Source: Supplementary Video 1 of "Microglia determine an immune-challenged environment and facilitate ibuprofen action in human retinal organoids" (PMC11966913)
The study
The authors make microglia-like cells (iMG) and retinal organoids from human induced pluripotent stem cells, dissociate the organoids into flat 2D cultures, and add the iMG. They test how these co-cultures respond to POLY(I:C), an immunostimulant that mimics viral infection through TLR3, with or without the anti-inflammatory drug ibuprofen.

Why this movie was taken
It is the untreated control for live imaging of iMG activity; companion movies show POLY(I:C) and POLY(I:C) plus ibuprofen. Precursor cells were added to the retinal culture at week 18.5; about 9 days later the culture received fresh medium without POLY(I:C), and it was imaged 24 h after that, at about week 20. The iMG express tdTomato throughout the cell (shown in white/grey); the retinal cells around them carry no tdTomato and are not seen. Single panel, confocal z-stacks with a 20x objective at 37 °C, one per minute for 20 min (20 frames); how the stacks were flattened is not stated. Scale bar 50 µm.

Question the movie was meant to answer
How do microglia-like cells move and change shape over 20 min in an unstimulated retinal culture?

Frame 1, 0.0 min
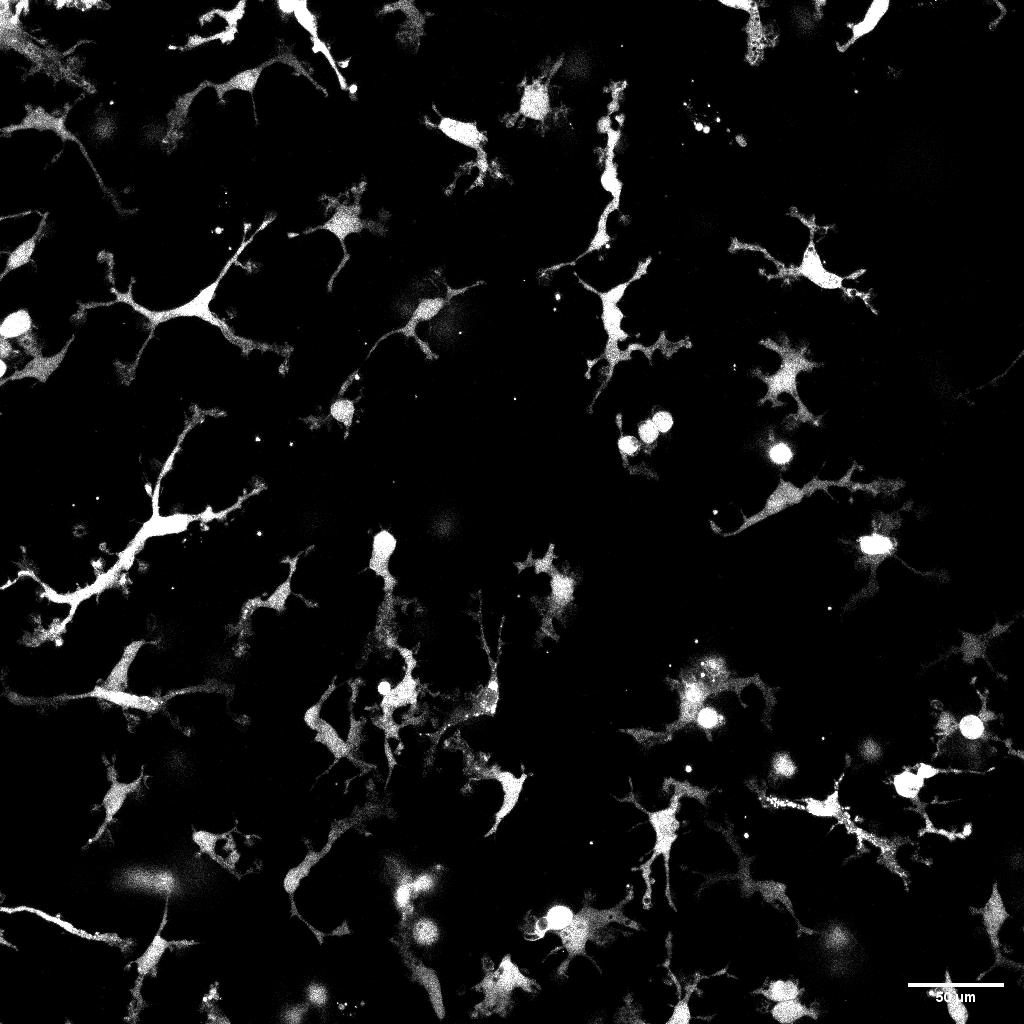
The iMG are the resident immune cells of this culture: human microglia-like cells that settled among retinal neurons and glia, which carry no tdTomato and so fill the dark spaces. In living brain and retina, unstimulated microglia hold their bodies fairly still while actin-driven processes extend and retract, sampling neighbours through receptors for nucleotides and other signals and engulfing debris. With no POLY(I:C) to engage TLR3, this control asks how much of that behaviour the iMG show at baseline.

About ten days after precursors were added, most iMG have a small body with two to five branching arms ending in ragged, lamellar or knobbed tips, some spanning over 100 µm. They are spread across the field with limited overlap, as expected of surveying cells. The population is mixed, though: some are elongated, others compact with short, frilly protrusions, and a minority are bright spheres about 10 µm wide, alone, in short rows or against branched cells. These could be unspread precursors, rounded or dying iMG, or cells being engulfed; shape alone cannot decide. Dark, rounded voids in a few cells are probably vacuoles or phagosomes around unlabelled material. The culture thus looks largely ramified but not uniformly resting, and motility remains to be seen.

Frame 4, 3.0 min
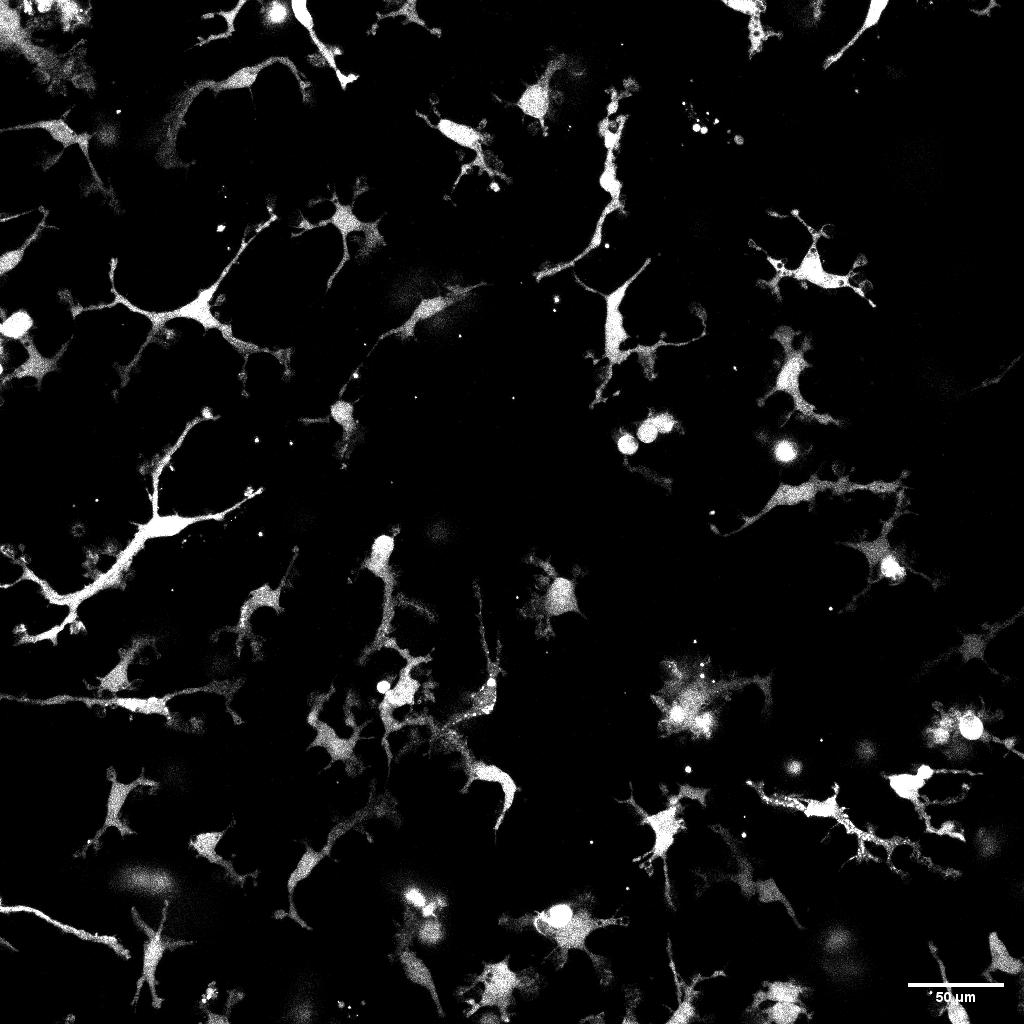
The unstimulated iMG are already surveying vigorously: within 3 min nearly every cell remodels its arm tips, while most cell bodies shift little. Stationary debris specks argue against drift. Actin polymerisation probably drives the tips outward and actomyosin contraction pulls others back, with both occurring in the same neighbourhood. One speckled cell pushes a new branch about 20 µm from its distal arm over successive minutes, while the nearby clustered cell loses its side process and becomes frilled.

The bright body resting on a dim branched cell ruffles by 1 min, then shifts roughly 15 µm, uncovering that cell's body, so it is probably a live, crawling iMG rather than a corpse being engulfed. In the row of three, one end sphere grows frills. The first sphere, at the other end, keeps a smooth body but bears a dim process that lengthens from about 20 to 35 µm, a first hint that it is alive and starting to spread.

The dark voids are of two kinds. Ring-like gaps in frilled edges vanish within a minute or two, so they are probably folds or cups of ruffling membrane. Round voids about 3 µm wide persist inside the arm of a branched cell near the lower edge and shift with it, as vacuoles or phagosomes would.

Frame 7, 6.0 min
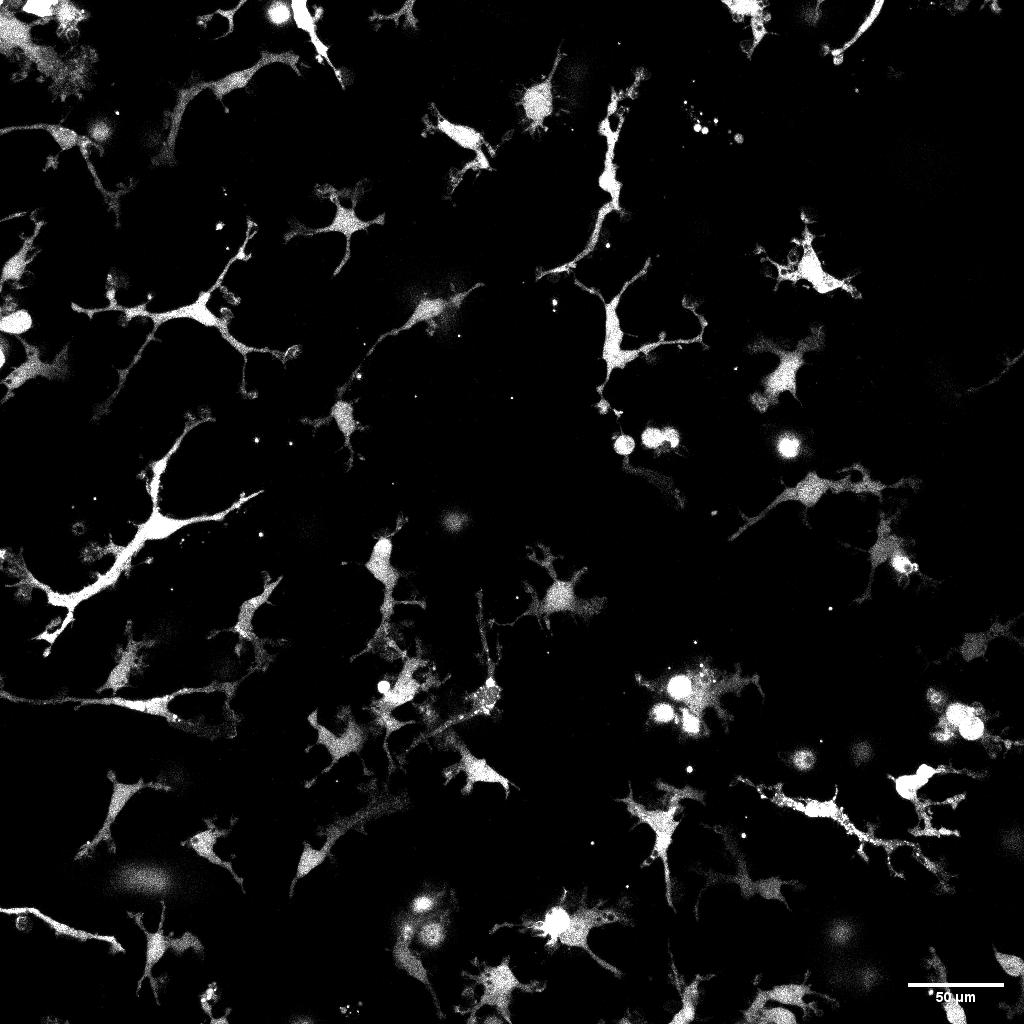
The unstimulated iMG keep remodelling, single cells switch between spread and rounded forms within minutes, and a few branched cells now move bodily. The bent cell beside the central cluster draws up its tail by about 20 µm as its body advances toward the cluster, and the cell below the lone sphere has carried its body about 13 µm toward its longer-reaching side since the start. Protrusion ahead with contraction behind probably drives both; most other bodies stay put.

On the dim branched cell in the lower half of the field, frilled bright bodies gather in their ruffles and end as three smooth, bright spheres. The bright end cell in the row of three smooths, then frills again by 6 min, and the lone sphere ruffles briefly at 4 min. Smoothness alone is therefore poor evidence of death; cortical actomyosin tension is probably rounding live cells, although focus may contribute. The crawling body I described earlier flattens into faint folds at 4 min, then compacts.

The cell above the lone sphere withdraws its lower arm by about 20 µm while growing one on its upper side. Another cell sends a fine thread down to the row's first sphere, probably sampling it; that sphere's own dim process goes on lengthening, to over 40 µm, and no engulfment is visible.

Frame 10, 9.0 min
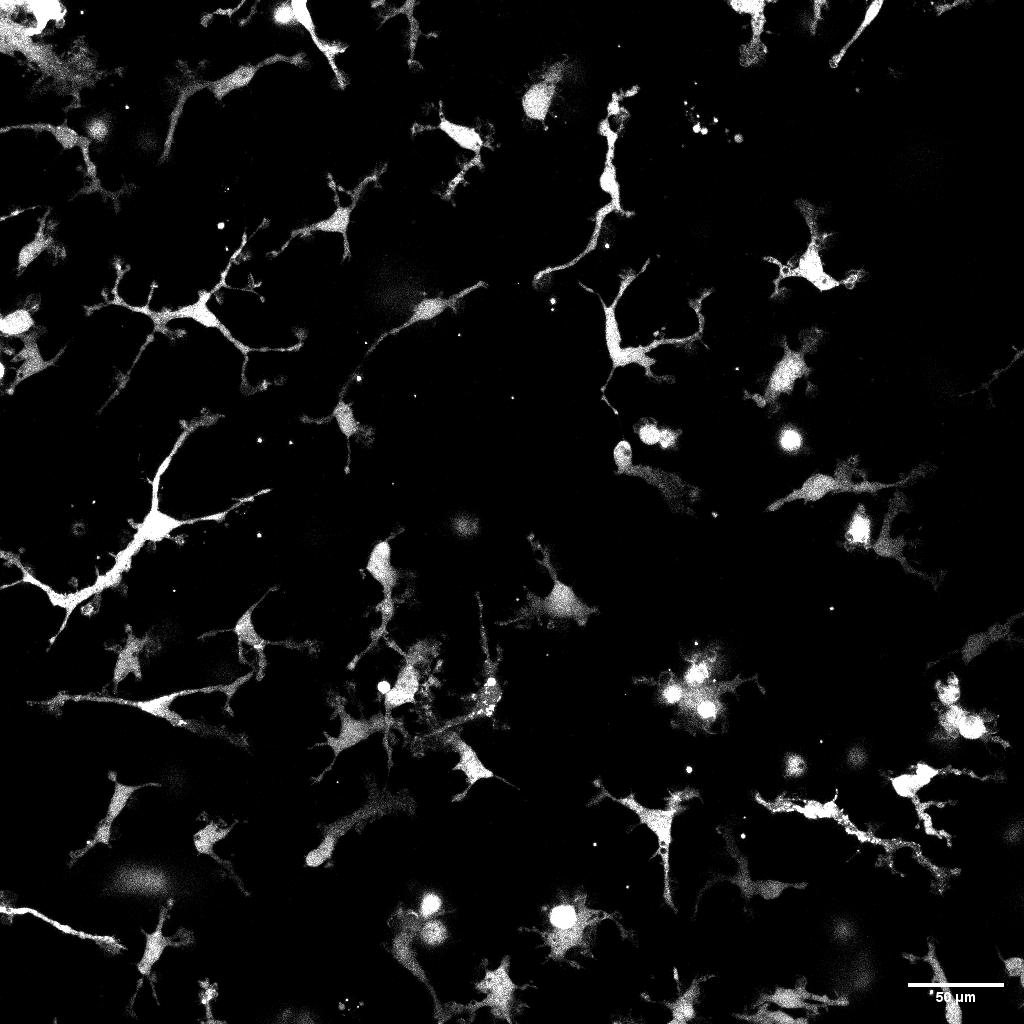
The unstimulated iMG keep redistributing their arms, and one rounded cell is clearly spreading. The row's first sphere becomes pear-shaped from 7 min as the dim process it has carried since the start broadens into a sheet; the combined area of sphere and sheet roughly doubles between 6 and 9 min while the bright rounded part shrinks. That fits a live cell emptying its body into a lamella better than a dim neighbour cupping it for uptake. Small dark voids appear in the body by 9 min. The thread from the branched cell above still reaches it, so this is probably contact between two living iMG rather than sampling of a corpse.

The compact cell on the dim branched cell fades at 8 min, and a similar body lies about 30 µm away at 9 min. That suggests a fast crawl, but in one minute it could be another cell coming into focus. The three spheres on their dim host frill and shift together by under 10 µm, with no clear engulfment.

Below the lone sphere, a branched cell withdraws its trailing arm by about 25 µm. Its body is nearly 20 µm ahead of its starting place, so this is probably rear retraction in a crawling cell. A spiky cell near the top loses most of its spikes from 7 min, while the thin arm it already had broadens into a one-sided fan by 9 min.

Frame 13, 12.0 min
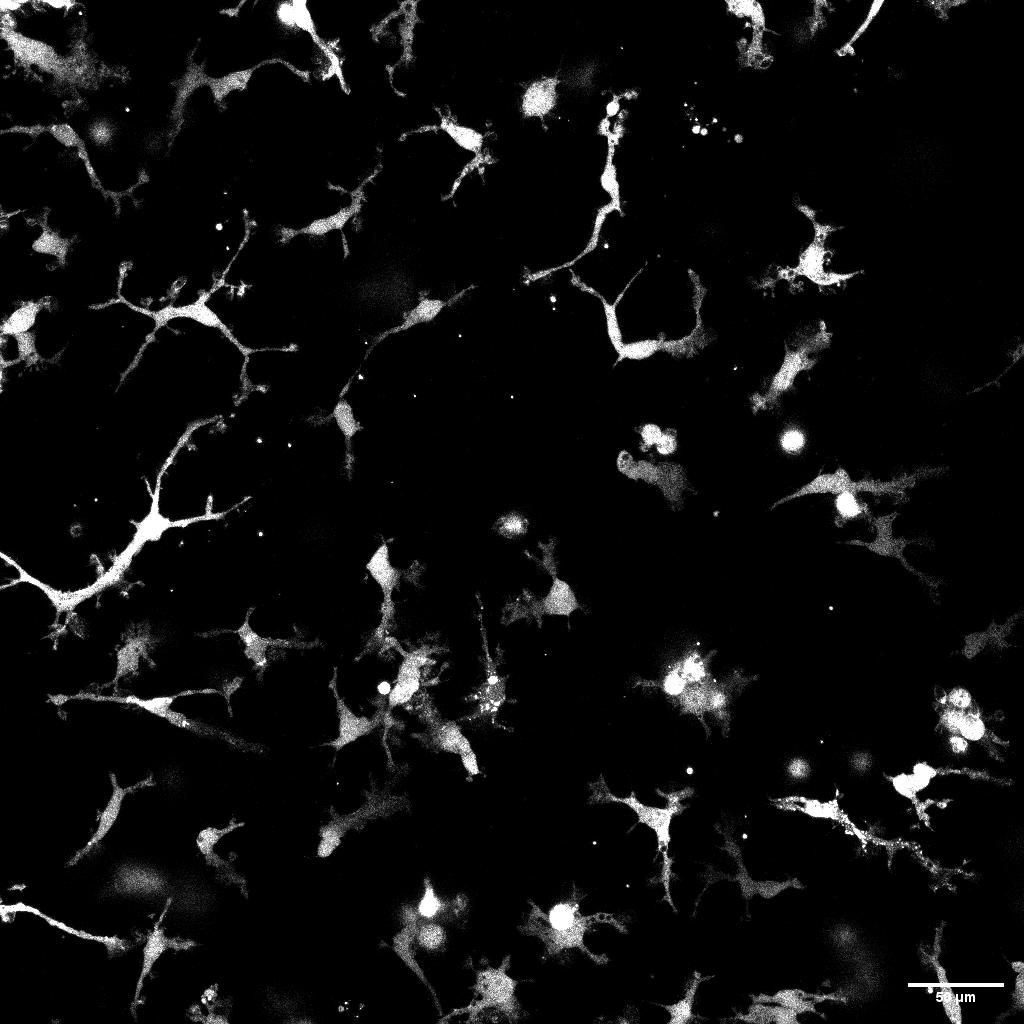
The unstimulated iMG now show both kinds of motility, but the division is not simply branched cells in place and compact cells on the move. The compact body I could not track at 9 min moves about 15 µm further and settles against the branched cell below the lone sphere with only a few small lobes left, supporting live crawling. To its left, a blurred round cell travels about 24 µm, mostly in the last minute, and becomes frilled. Stationary neighbours argue against drift; fast amoeboid crawling or loose attachment could explain it.

Branched cells relocate too. The bent cell pulls its body roughly 15 µm further, up against the central cluster, with its tail trailing. The thread to the row's first cell is gone by 10 min, so that contact was brief; its owner loses side branches, begins to shift its body into its thickened right arm and brings its upper arm to a neighbour's tip. The first cell's bright body disappears as its sheet grows further, strongly favouring one spreading cell over uptake by another.

The spiky cell near the top draws in its broad arm and is left with short stubs, so its polarity was short-lived. One of the three clustered spheres fades at 12 min, through flattening, focus change or uptake; this view cannot distinguish them.

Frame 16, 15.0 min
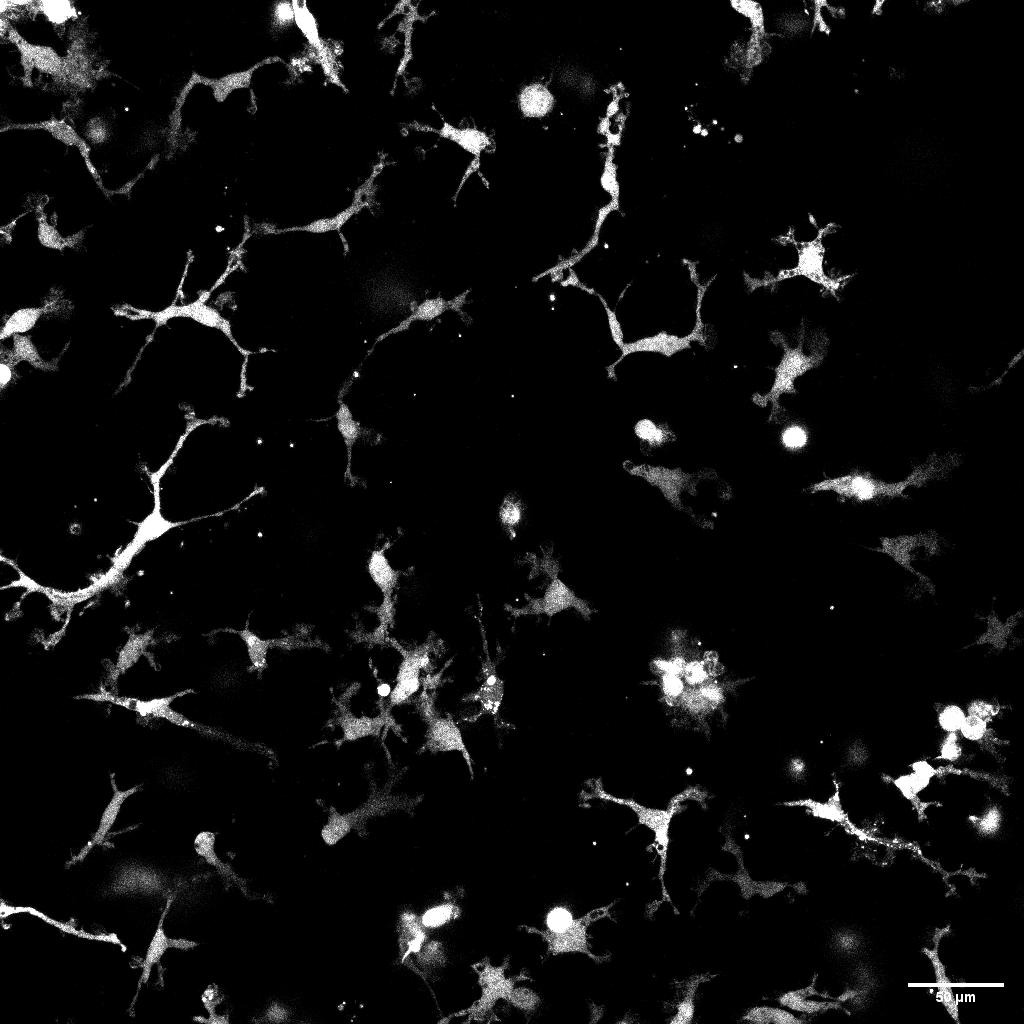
The unstimulated iMG keep up both behaviours, and separate cells now bring arms together. In the upper left, a branched cell lengthens one arm by about 16 µm until its tip overlaps an upper arm of the large branched neighbour, close to where their tips seemed to meet at 2 min. They probably touch again, although a flattened stack cannot prove it.

The cell that spread from the row's first sphere is now branched: two thin arms curve around a dark gap about 20 µm wide, one reaching a fixed debris speck. The gap may hold an unlabelled retinal cell, but nothing here shows it.

The compact cell below the lone sphere moves about 11 µm onto its branched neighbour's body and dims, while that neighbour draws in its left arm by about 20 µm and keeps advancing the other way, so the two partly slide past each other. Uptake remains possible, but no engulfing cup is visible around it.

The clustered sphere that faded at 12 min is bright again by 13 min, so lasting uptake or death is unlikely. The group then frills into several lobes and rings. The cluster near the right edge also spreads and re-rounds within minutes, consistent with reversible shifts between cortical tension and actin-driven protrusion, though focus may contribute. Meanwhile, the spiky cell near the top becomes smooth and round.

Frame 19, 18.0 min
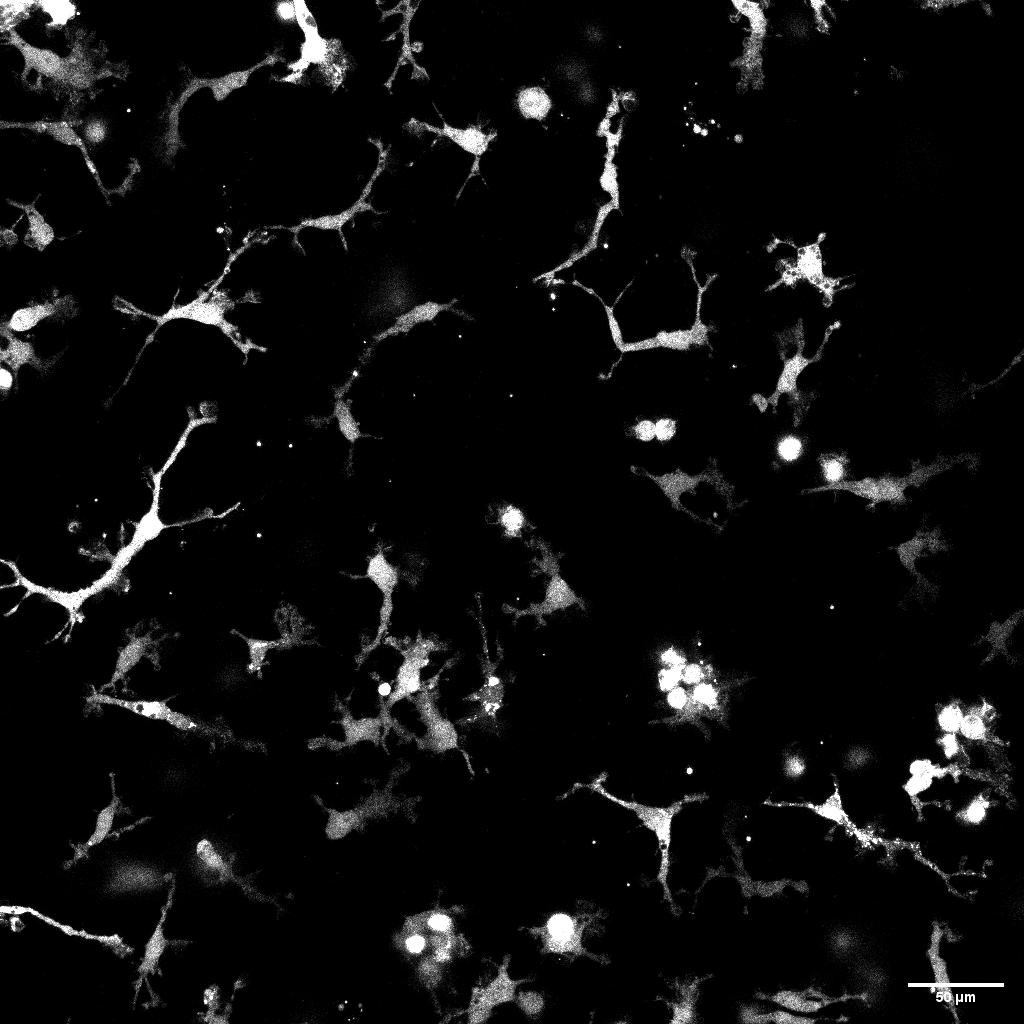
The unstimulated iMG go on exchanging places and contacts, and the crawling compact cell argues against its own uptake. It nearly vanishes against its branched neighbour at 16 min, brightens again by 17 min and stands at that cell's upper edge by 18 min, about 18 µm from where it started. It probably flattened while crossing, then rounded, although a focus change could explain the dimming. The neighbour meanwhile carries its own body on in the opposite direction.

The cell that spread from the row's first sphere brings its two arms together by 18 min, so that they form a nearly closed ring around the dark gap and its debris speck. This could be the wrapping of an unlabelled retinal cell or just arms that crossed; no uptake is evident.

Frilled cells also round up. The cluster on its dim host goes from lobes and rings to at least five compact spheres, and the frilled end cell left over from the row of three becomes a smooth sphere again beside its partner, re-rounding rather than dividing.

Arm contacts turn over too. In the upper left, two arms that met at 17 min have parted by 18 min, whereas the overlap formed by 15 min persists even as the large branched cell withdraws its lower right arm by about 20 µm. Contact is evidently selective or simply short-lived, without any stimulus.

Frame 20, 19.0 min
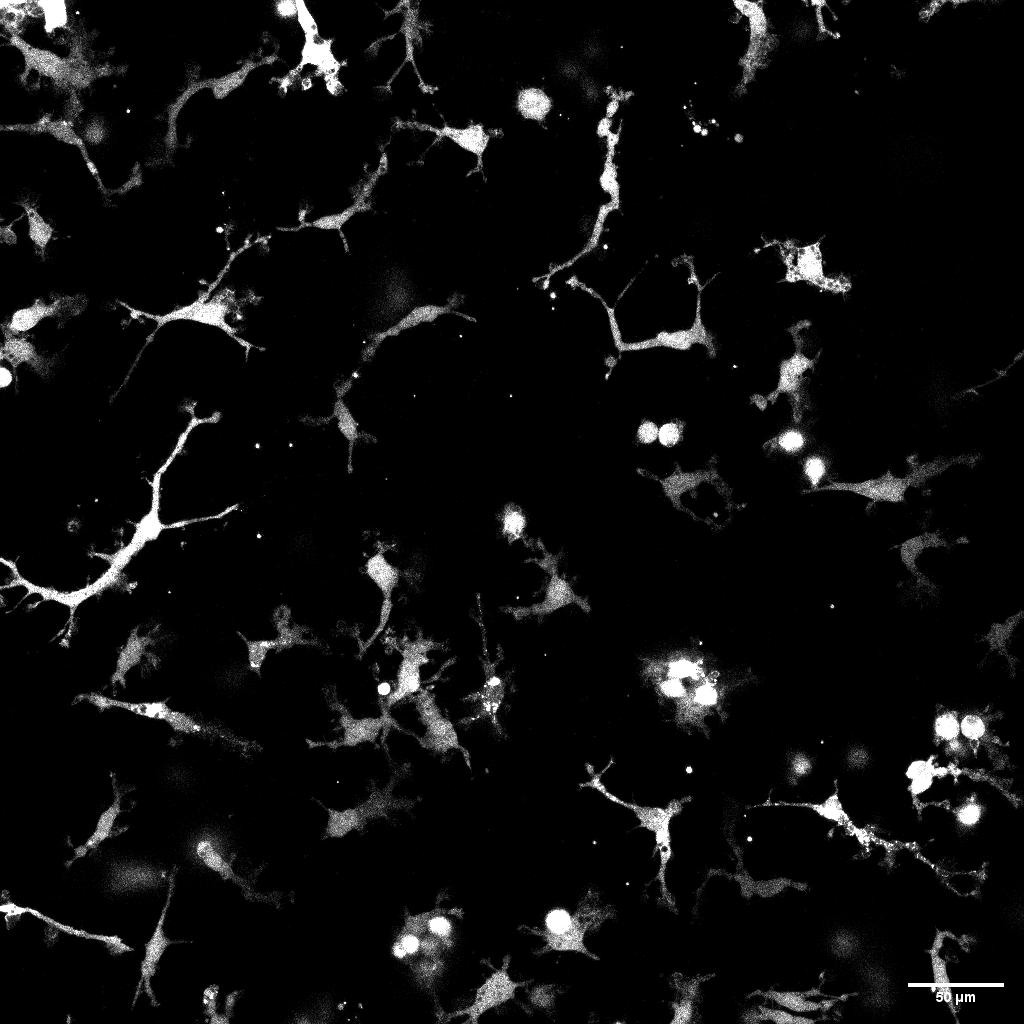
The unstimulated iMG are nearly as active in the last minute as in the first, and rounding again proves reversible. On the dim host, at least five compact spheres become about three irregular, partly merged bright bodies with a faint fringe, probably as cortical tension relaxes and cells spread over one another; focus may contribute, and uptake is not evident. The lone sphere, mostly smooth since it ruffled at 4 min, puts out a frilled lobe on one side, so it is probably a living iMG. The crawling compact cell moves about 10 µm along its neighbour's arm and tapers toward it, suggesting attachment.

Branched cells still remodel: the star-shaped cell draws several arms into a broader, webbed outline in which round voids, present since the start, show clearly and are probably vacuoles. The ring of arms made by the former sphere stays closed around its dark gap without shrinking, so wrapping has not gone on to visible uptake. The upper-left overlap that persisted at 18 min now narrows to a small apparent gap, favouring transient contact.

Across 19 min, baseline iMG thus combine restless arm surveying around mostly steady bodies with reversible rounding and the crawling of a minority, branched cells as well as compact ones. Whether POLY(I:C) shifts that balance needs the companion movies.

